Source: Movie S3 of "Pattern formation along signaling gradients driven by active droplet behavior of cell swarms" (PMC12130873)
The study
The authors place Dictyostelium amoebae on lawns of the bacteria they eat and use light sheet microscopy, macrophotography and mathematical modelling to study how the cell population and its food source are organised in space and time. Cells that run out of bacteria starve and enter their developmental programme.

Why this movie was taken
It is part of the basic description of the feeding front, the border where the Dictyostelium population meets the bacterial lawn. Cells are AX2 (not a mutant) with nuclei labelled by histone H2B-mCherry, shown in orange; the bacteria are GFP-labelled Klebsiella, shown in green. The sample is on agar under silicone oil, imaged with 10x objectives. Single panel: a maximum projection of the 3D light sheet data, viewed from above. The printed clock runs from 0 to 416 min, about 2 min per frame. Scale bar 200 µm.

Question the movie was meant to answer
How are the Dictyostelium cells and the bacteria distributed around the feeding front, and how does each distribution change over time?

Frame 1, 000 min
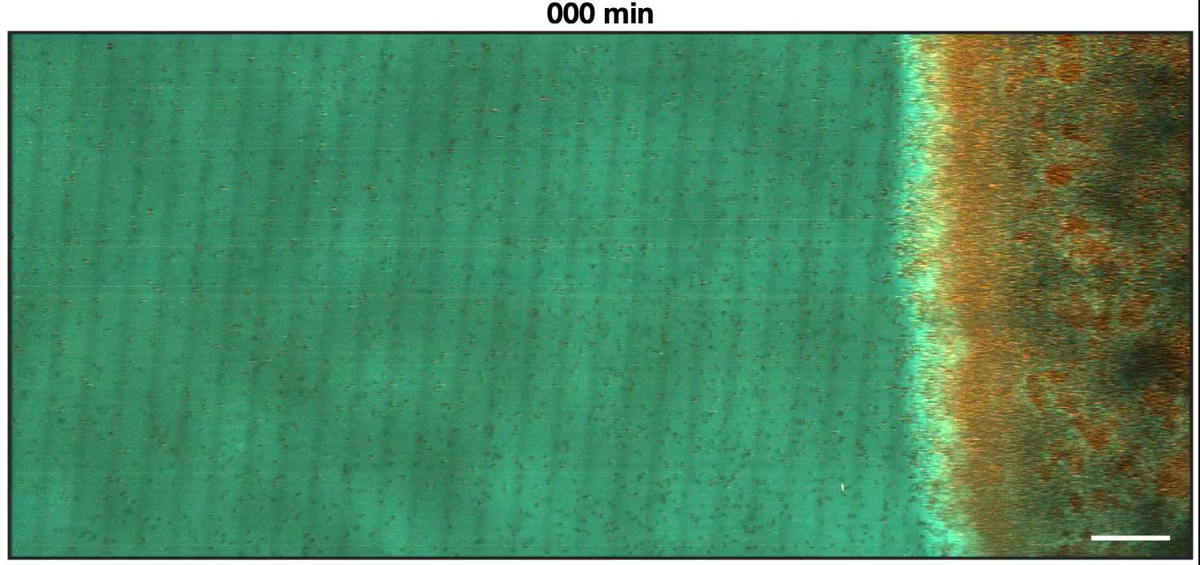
Dictyostelium amoebae are eating their way into a lawn of GFP-labelled Klebsiella, and the feeding front is where the two populations meet. Amoebae are known to track bacteria by chemotaxis to products such as folate, engulf them by phagocytosis and divide every few hours. Cells left without food starve, and over several hours begin signalling with cAMP and aggregating. The movie tests how growth, movement and food depletion together shape both populations over about seven hours.

At the start, the front is already established. The unexploited lawn carries nearly uniform GFP, peppered with small dark spots. Many coincide with H2B-mCherry signal, and closer views in a companion movie show single nucleated amoebae in such spots, so most are probably scattered amoebae feeding ahead of the main population. At the lawn's edge GFP rises into a bright rim roughly 80 to 100 µm wide, where bacteria are piled more thickly: companion side views show the bacterial layer rising into a wedge at the swarm's foot. Directly behind it, amoebal nuclei crowd into a dense band roughly 200 µm deep, where feeding is presumably most intense. Further back, nuclei are less uniformly packed, with clumps up to about 70 µm across that have already begun to gather; nothing here shows that they are cAMP aggregates. GFP there is patchy, from leftover or possibly ingested bacteria, so clearance behind the front is incomplete.

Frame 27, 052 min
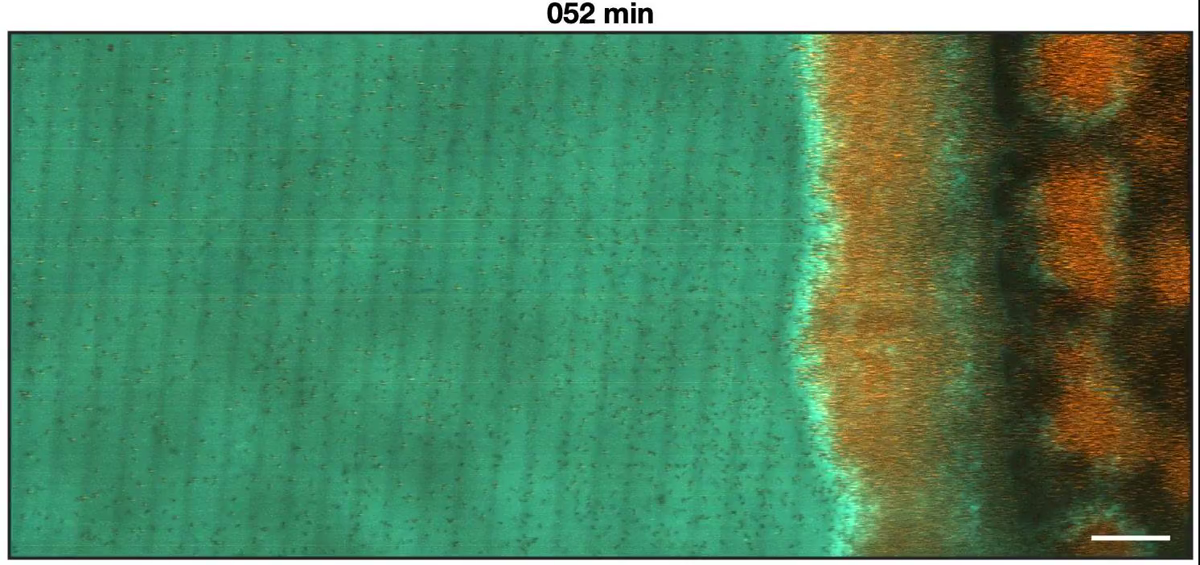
The feeding population is splitting in two: one part advances into the lawn while the other gathers into mounds behind it. The front moves about 270 µm in 52 min, a steady 5 µm/min or so, with a bulge forming midway along it. The bright bacterial rim narrows as the dense amoebal band broadens to about 300 µm, probably because the front edge outruns the rear, with division adding little in under an hour.

By 18 min a gap poor in both nuclei and GFP has opened behind the band. Beyond it, the small clumps stay put, enlarge and merge into mounds 200 to 400 µm across, while the ground between them empties, so amoebae are probably being drawn in. Starvation-induced cAMP chemotaxis need not be the cause. The front passed here only about two hours ago, early for that programme, and companion colonies lacking acaA, whose cells fail to aggregate by cAMP relay [PMC3316131], shed similar clumps. Cell-cell cohesion that rounds the group up like a droplet, or attraction to leftover bacteria, fits better. GFP persists around the mounds and, from about 34 min, at the band's rear, suggesting bacteria that escaped engulfment.

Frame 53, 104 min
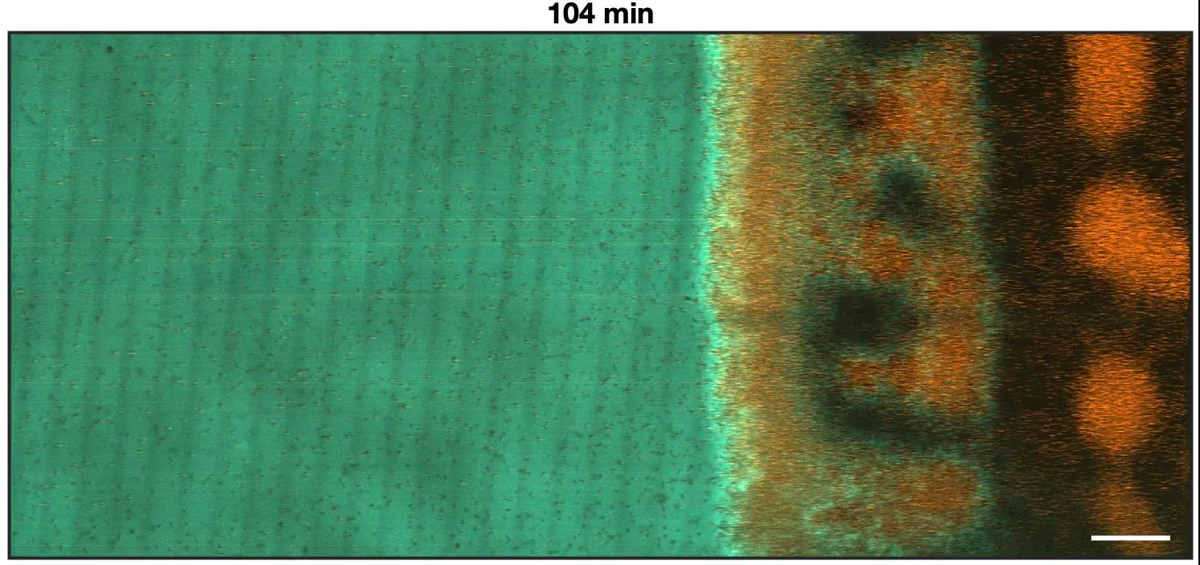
The feeding band is breaking up behind its leading edge, and amoebae and bacteria do not vanish in one fixed order. The front still advances at about 5 µm/min and straightens as its lagging parts catch up, while the band's rear edge barely moves. This supports the earlier idea that the front outruns the rear.

Within the band, one patch about 80 µm wide loses GFP by 70 min while still crowded with nuclei. From about 80 min it loses nuclei too, and by 104 min it has widened into a clearing some 250 µm across. Here local depletion precedes departure, as it does in a second clearing. In two neighbouring clearings, however, the nuclear signal halves 12 to 14 min before the GFP does, so amoebae leave while bacteria remain. Exhausted food may open some holes, while others open as amoebae are pulled toward the front band or into the nuclear clumps forming between clearings, probably by cohesion.

Further back, the mounds round up, lose their GFP halos and shift about 30 to 120 µm away from the front, one merging with a neighbour. They have probably eaten the last bacteria around them. Rounding and fusing are what a cohesive, droplet-like group of cells would do, and neither needs cAMP signalling, which is not visible.

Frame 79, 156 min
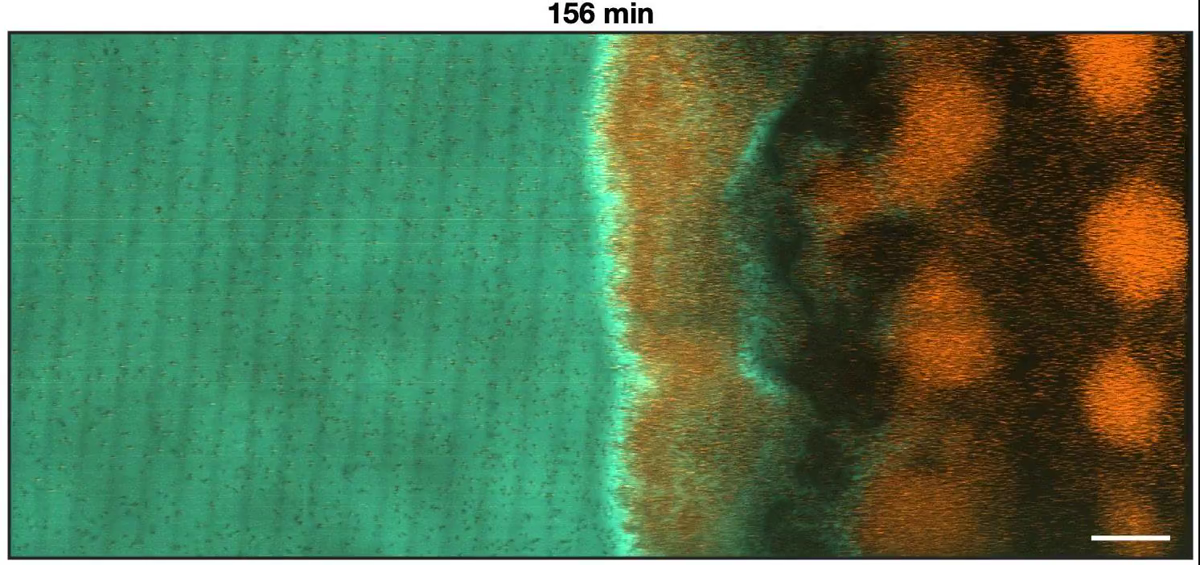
The feeding population sheds its rear half again, repeating the split seen at the start. The clearings widen and join between about 112 and 130 min, so a continuous trench poor in bacteria and amoebae cuts off a front band roughly 300 µm deep. That band keeps advancing at about 5 µm/min, which suggests that losing its rear does not slow feeding. The stalled rear edge noted earlier belonged to the part being shed.

The shed amoebae contract into a second row of mounds about 450 to 500 µm ahead of the first, losing their GFP fringe as they compact. Scattered nuclei also spread into the gap between rows by 148 to 156 min. Once cut off from the lawn, the shed group probably rounds up through cell-cell cohesion. Mutual chemotaxis is possible but not required, since colonies lacking acaA shed clumps too in a companion movie.

At the front, a notch forms by 122 min between two lobes and partly fills by 156 min. GFP strengthens along the band's new rear edge, first behind the notch, probably marking uneaten bacteria left by uneven grazing, as behind the earlier band.

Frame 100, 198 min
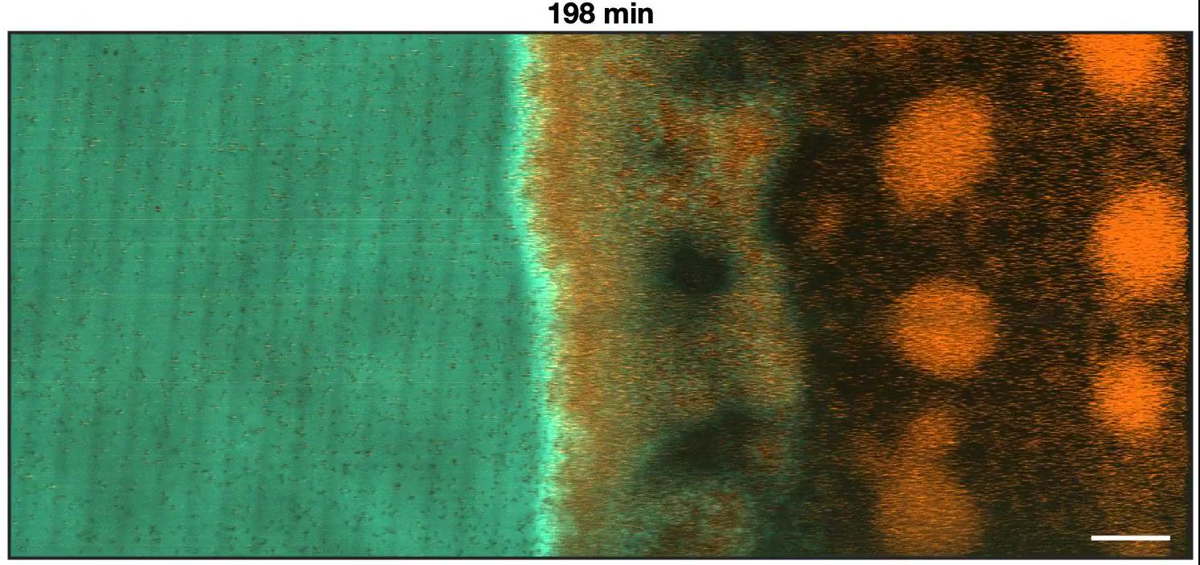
The feeding band is starting a third round of break-up. The front still advances, at about 4.5 µm/min, while the rear does not follow, so the band roughly doubles to about 600 µm deep. Within it, patches thin from about 160 min. In the two largest the nuclear signal halves 10 to 16 min before the GFP does, so here amoebae withdraw while bacteria are still present, and food loss alone does not explain the holes. One becomes nearly empty and about 150 µm wide by 192 min. Nuclei clump between the clearings, most clearly from 184 min. This hole comes almost 100 min after a comparable one in the previous round, which at this speed gives 450 to 500 µm, close to the mound-row spacing. A recurring cycle of growth, thinning and gathering could therefore set that spacing.

The rear GFP strip shifts up to about 100 µm away from the front, fading as nuclei fill the notch. Amoebae are probably grazing backward into the leftover bacteria, so the rear edge is a second, temporary feeding front.

Second-row mounds compact as one draws in its arm, leaving a small clump that dwindles, consistent with continued cohesion or attraction.

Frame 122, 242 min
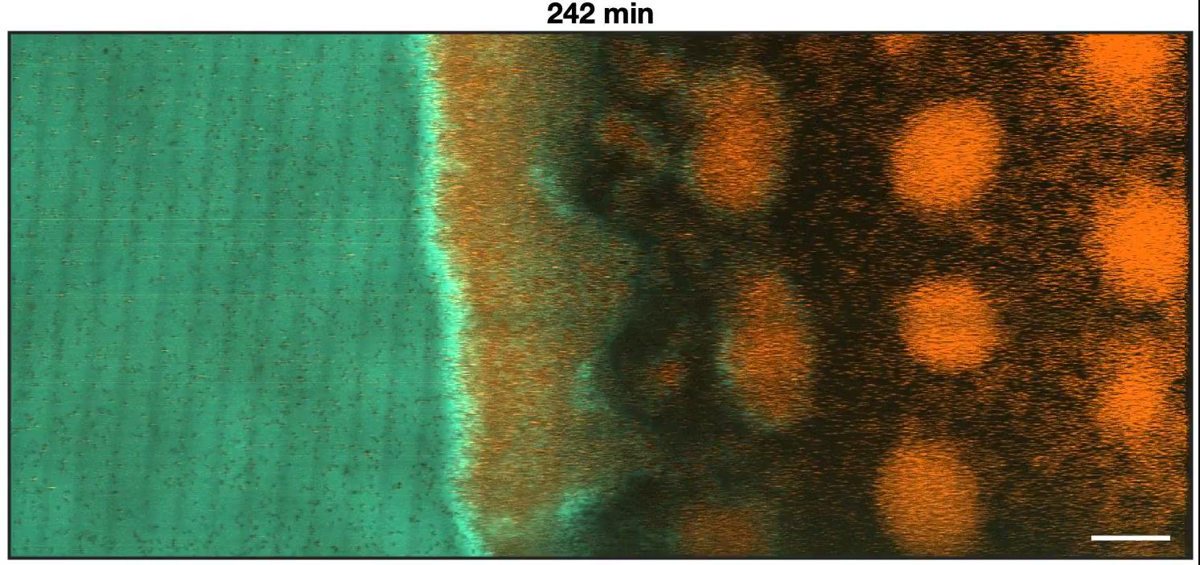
The feeding population completes its third split. Clearings enlarge and join into an irregular trench between about 212 and 234 min, leaving an advancing band roughly 280 to 490 µm deep. The front still moves at 4 to 6 µm/min. Comparable gaps opened near 18 and 120 min, so the cycle is about 100 to 110 min. At this speed that gives about 500 µm, close to the observed row spacing of 450 to 500 µm.

Shed amoebae gather along the old rear edge, where bacteria remained, forming two elongated mounds by 212 min that then thicken. Both still have GFP fringes, so gathering begins before local food is gone. This favours cohesion or attraction to leftover bacteria over a starvation response at the outset. Smaller clumps remain in the trench, probably not yet captured.

From about 228 min, GFP strengthens in the notches of the new rear edge, probably another set of uneaten bacteria that will seed backward grazing. The second row holds its position, and its lower mound rounds up. In the oldest row one mound begins to widen and blur as scattered nuclei thicken between the rows, so amoebae are probably starting to leave it.

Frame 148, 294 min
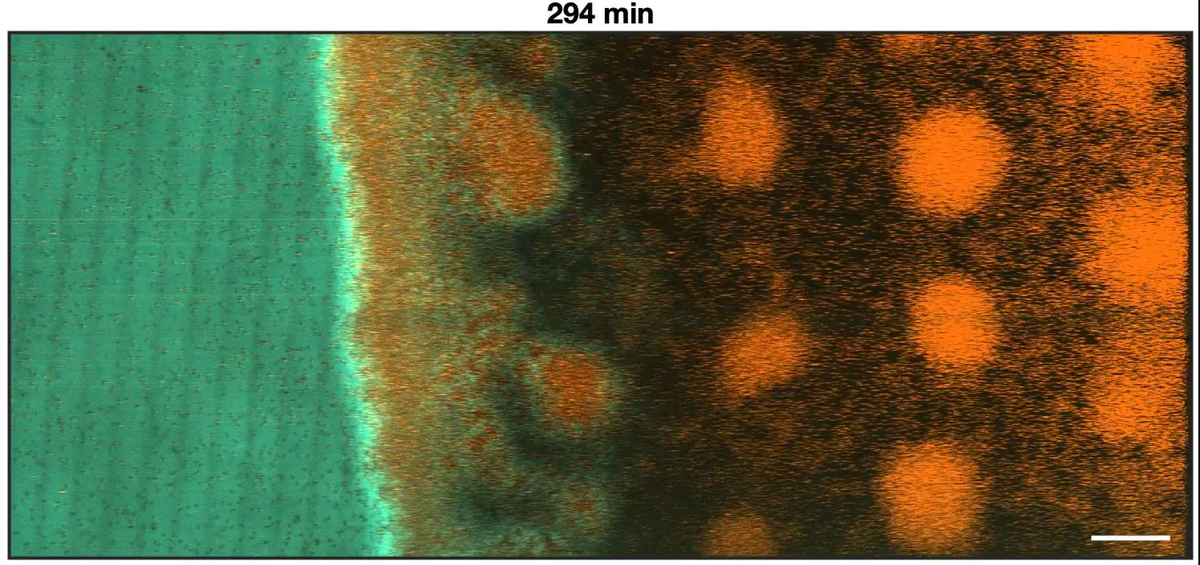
The feeding population begins a fourth round of break-up, and the old rear edge foreshadows where the next mounds form. The front keeps advancing at about 5 µm/min. Behind it, a lobe of the band between two GFP-rich notches thins from about 250 min, roughly 90 min after the previous patches appeared, and becomes a clearing by 276 to 286 min. Its nuclear signal halves 15 to 30 min before its GFP, so amoebae leave this lobe with bacteria still in it.

Amoebae instead accumulate at the notches as GFP there fades. One clump is visible by 268 min and is nearly isolated by 294 min, still GFP-fringed; another gathers at the upper notch. Leftover bacteria therefore probably hold or attract amoebae and seed the mounds, although cohesion could then consolidate them. The new clumps lie roughly 490 to 600 µm ahead of the third row, supporting a recurring spacing.

The third-row mounds lose their GFP fringes by about 260 to 268 min and contract. The upper one reaches toward the trench as the small clumps there vanish, suggesting capture. The oldest row does the reverse: its mounds flatten, two blur into one another, and scattered nuclei thicken around them, so amoebae are probably dispersing from mounds that had been compact for over two hours.

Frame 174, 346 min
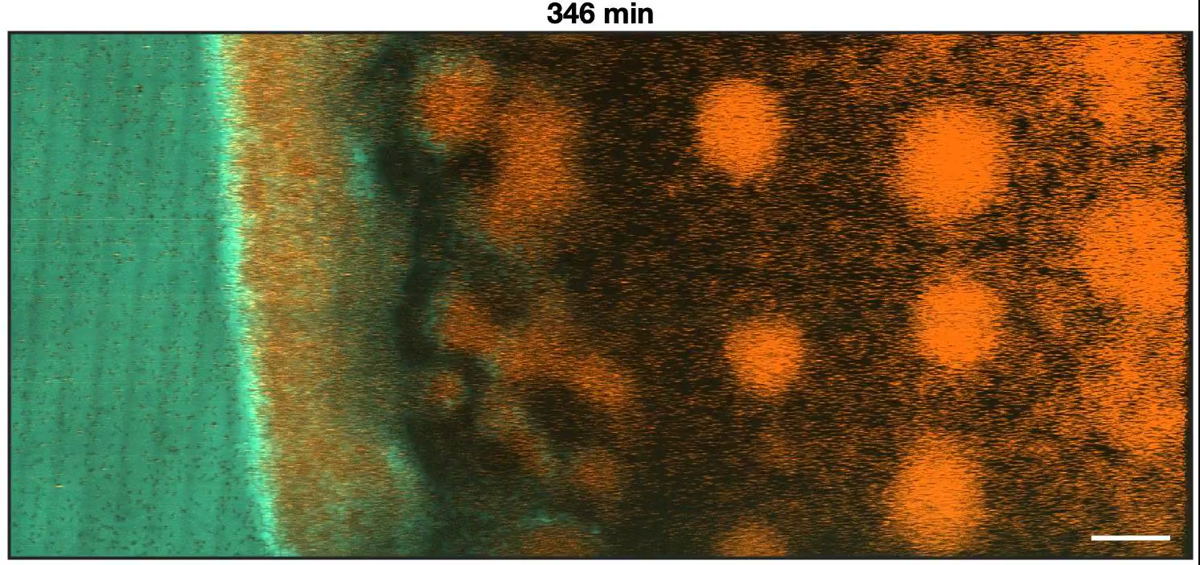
The feeding population completes its fourth split, but the amoebae it sheds have not yet settled into stable mounds. Clearings that open in front of the upper clump from about 302 min join those lower down by 338 to 346 min, leaving a band roughly 370 to 460 µm deep that still advances at about 5 µm/min. The split comes about 110 min after the third, in keeping with a cycle near 100 min.

The lower clump, compact and GFP-fringed at 312 min, loses its fringe and stretches toward newer clumps nearer the trench. The upper one bends and largely separates into two lobes, the rear one losing its fringe first. Amoebae are probably leaving depleted spots for nearby bacteria. Cohesion could also remodel them, because an irregular droplet-like group pinches as well as rounds; in a companion wild-type movie an elongated clump necks into two round ones.

The third-row mounds, by contrast, draw in their arms and round up while scattered nuclei fill the ground around them. The oldest row keeps spreading, its mounds now little more than thickenings in a layer of scattered amoebae. From 328 min GFP again concentrates at points along the band's new rear edge, likely the next leftover bacteria.

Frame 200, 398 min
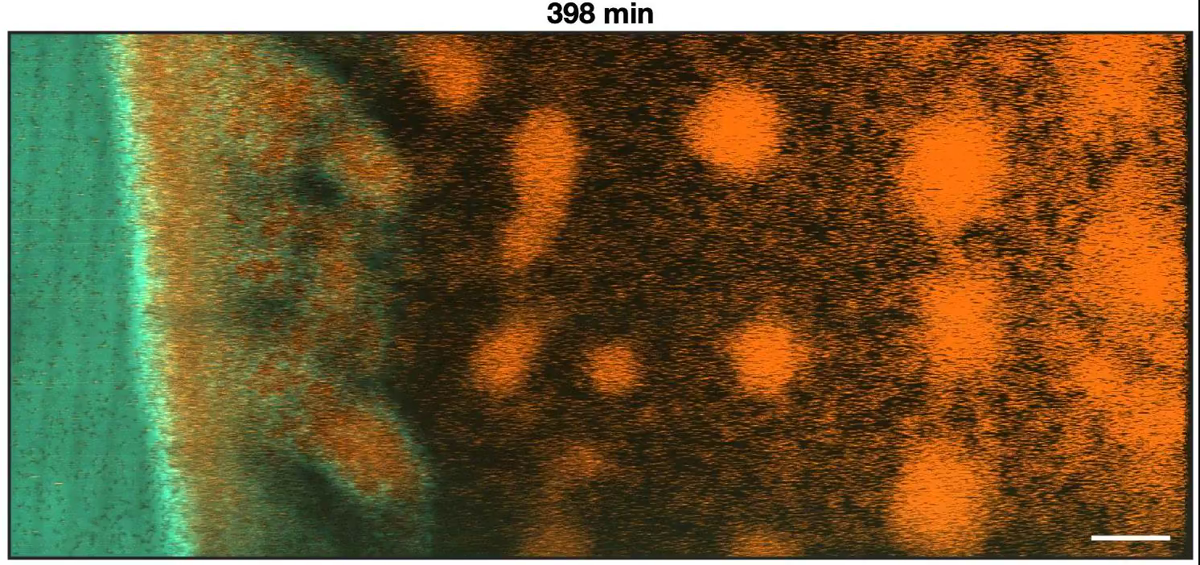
The feeding population enters a fifth round of break-up while the amoebae shed last time finally settle into mounds. The front still advances at about 5 µm/min, and the rear edge grazes backward by up to about 100 µm, so the band deepens to roughly 650 to 700 µm. Its rear half turns patchy from about 364 min. A clearing widens beside the lower lobe, its nuclei thinning about 10 min before its GFP; by 390 min a hole about 100 µm wide opens near the upper one, where GFP falls about 10 min ahead of nuclei. Either order can therefore occur within one round. Nuclei condense at both former GFP-rich notches, most strongly into an elongated, still GFP-fringed clump at the lower one. This again suggests that leftover bacteria seed mounds, though cohesion could contribute.

The fourth-row clumps lose their fringes by about 372 min, then compact. The upper rear lobe joins a small neighbour, the lower group resolves into two round mounds, and the weak chain beneath largely disperses. Compaction follows food loss here, but that order does not show starvation signalling, since colonies lacking acaA also shed lasting clumps. Their uneven spacing suggests that local grazing history modifies the cycle.

The second row now begins to flatten and blur, as the first did earlier, and scattered nuclei thicken between the two.

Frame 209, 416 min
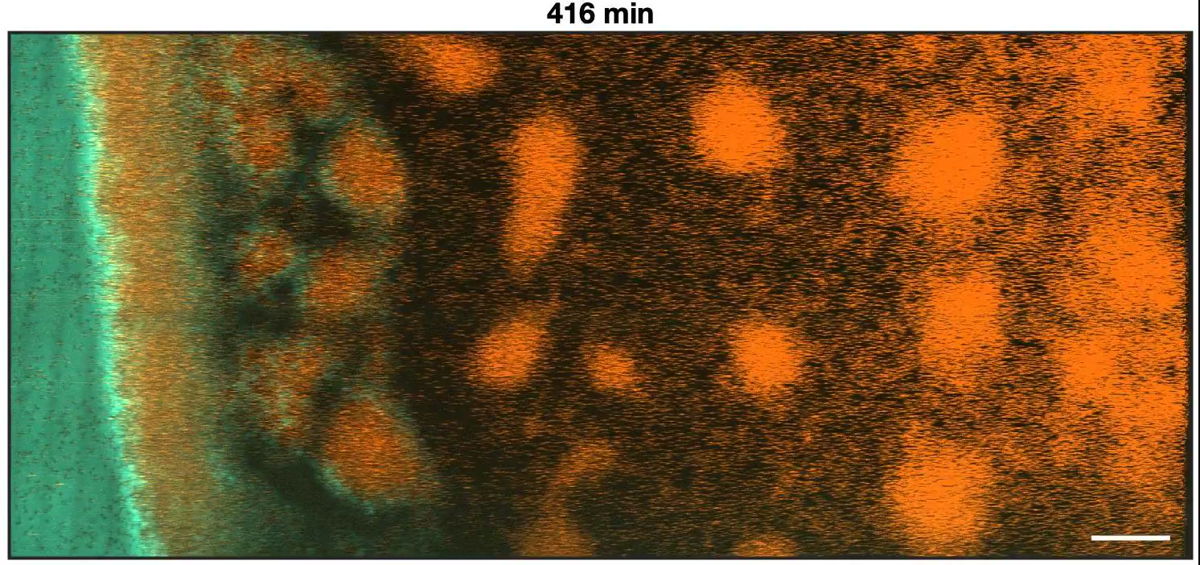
The feeding population has almost completed a fifth split, this time breaking its rear half into many small clumps. The front still advances at about 5 µm/min. Holes poor in both GFP and nuclei widen and link from about 404 to 416 min, and a gap follows behind a front band now roughly 280 µm deep, though the two sides remain connected in places near its upper end. This comes about 75 min after the fourth split, so the cycle is not strictly regular.

About six clumps round up, some only 200 to 300 µm apart. Several condense mid-band, not at the GFP-rich notches, so leftover bacteria at notches cannot be the only seeds. Each has a nuclear core with GFP around its edge, so amoebae are gathering before nearby food is gone. Cohesion that breaks the rear into droplet-like groups, or attraction to remaining bacteria, could explain this speed.

The older rows show what follows. Third- and fourth-row mounds hold their places, and one fourth-row pair merges into a smoother body. The second row has ragged, spreading edges, and the first has largely dispersed into a layer of scattered amoebae, so under these conditions a compact mound is a temporary state lasting a few hours.

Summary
Dictyostelium amoebae eat through a Klebsiella lawn as a dense feeding band that advances steadily while repeatedly leaving part of itself behind. The front travels about 2.1 mm in 416 min, close to 5 µm/min throughout. Behind its leading edge the band develops clearings. In some GFP falls before nuclei leave (70 to 104 min), but in about two thirds of those followed the nuclei thin first, typically 10 to 15 min before the GFP. Clearings then join into a trench that cuts off the band's rear. Separations occur near 18, 120 to 130, 234 and 340 min, with a fifth nearly complete at 416 min. Between splits the band deepens because its rear stalls or grazes backward into leftover bacteria, probably helped by division. Shed amoebae clump, lose their GFP fringes and usually compact into mounds, in rows roughly 450 to 600 µm apart. These are not permanent: the first row flattens and disperses from about 240 min and the second begins to after about 350 min. Local food loss is therefore not a sufficient trigger for every split. Cohesion, with the rear losing contact with the food gradient at the front, is a likely explanation. Aggregative cAMP signalling is not required, because acaA-null colonies in a companion movie shed similar clumps.

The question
The movie answers the descriptive question clearly. Bacteria form a broad lawn ending in a bright, raised GFP rim, which narrows from roughly 80 to 100 µm at 0 min to about 50 to 65 µm and then persists. Amoebae crowd directly behind it, with isolated amoebae scattered through the lawn ahead. Their band is continuous at first, but develops holes (104 min), is reduced to a narrower front band (242 and 346 min) and breaks up again (416 min). Residual bacteria remain in the band, along its rear edge and around young clumps, then disappear as mounds mature. Nuclei scattered between the older rows increase throughout, as the oldest mounds spread. The movie answers only partly why these distributions arise: a maximum projection hides layer thickness, and division, starvation state and cell movement are not measured.

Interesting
Shedding recurs while front speed barely changes. The first four splits are about 105 to 110 min apart, the fifth only about 75. Front feeding may therefore be largely independent of the rear. I am confident of the recurrence, less so of a fixed period. A companion movie along thin lines of bacteria reports one shedding per 4.35 h, so the interval depends on conditions. If the band sheds on reaching a critical size, slowing division should lengthen the interval; if depletion sets it, lawn density should.

Amoebae gather while bacteria still fringe the clumps (242 and 416 min), and often leave a spot before its GFP is gone. That favours cohesion, or attraction to food elsewhere, over a response to full starvation. The timing is measured, the cause uncertain. Adhesion mutants and folate-sensing mutants would separate these options.

The oldest mounds spread back into scattered amoebae. They may lose cohesion once starved, or the cells may be dispersing to search for food; aggregation could follow later. My confidence that they flatten is high, because a height map of the same data shows it too, but the cause is unknown. A longer recording with a cAMP reporter and a developmental marker would show whether the dispersed cells or the mounds develop first.

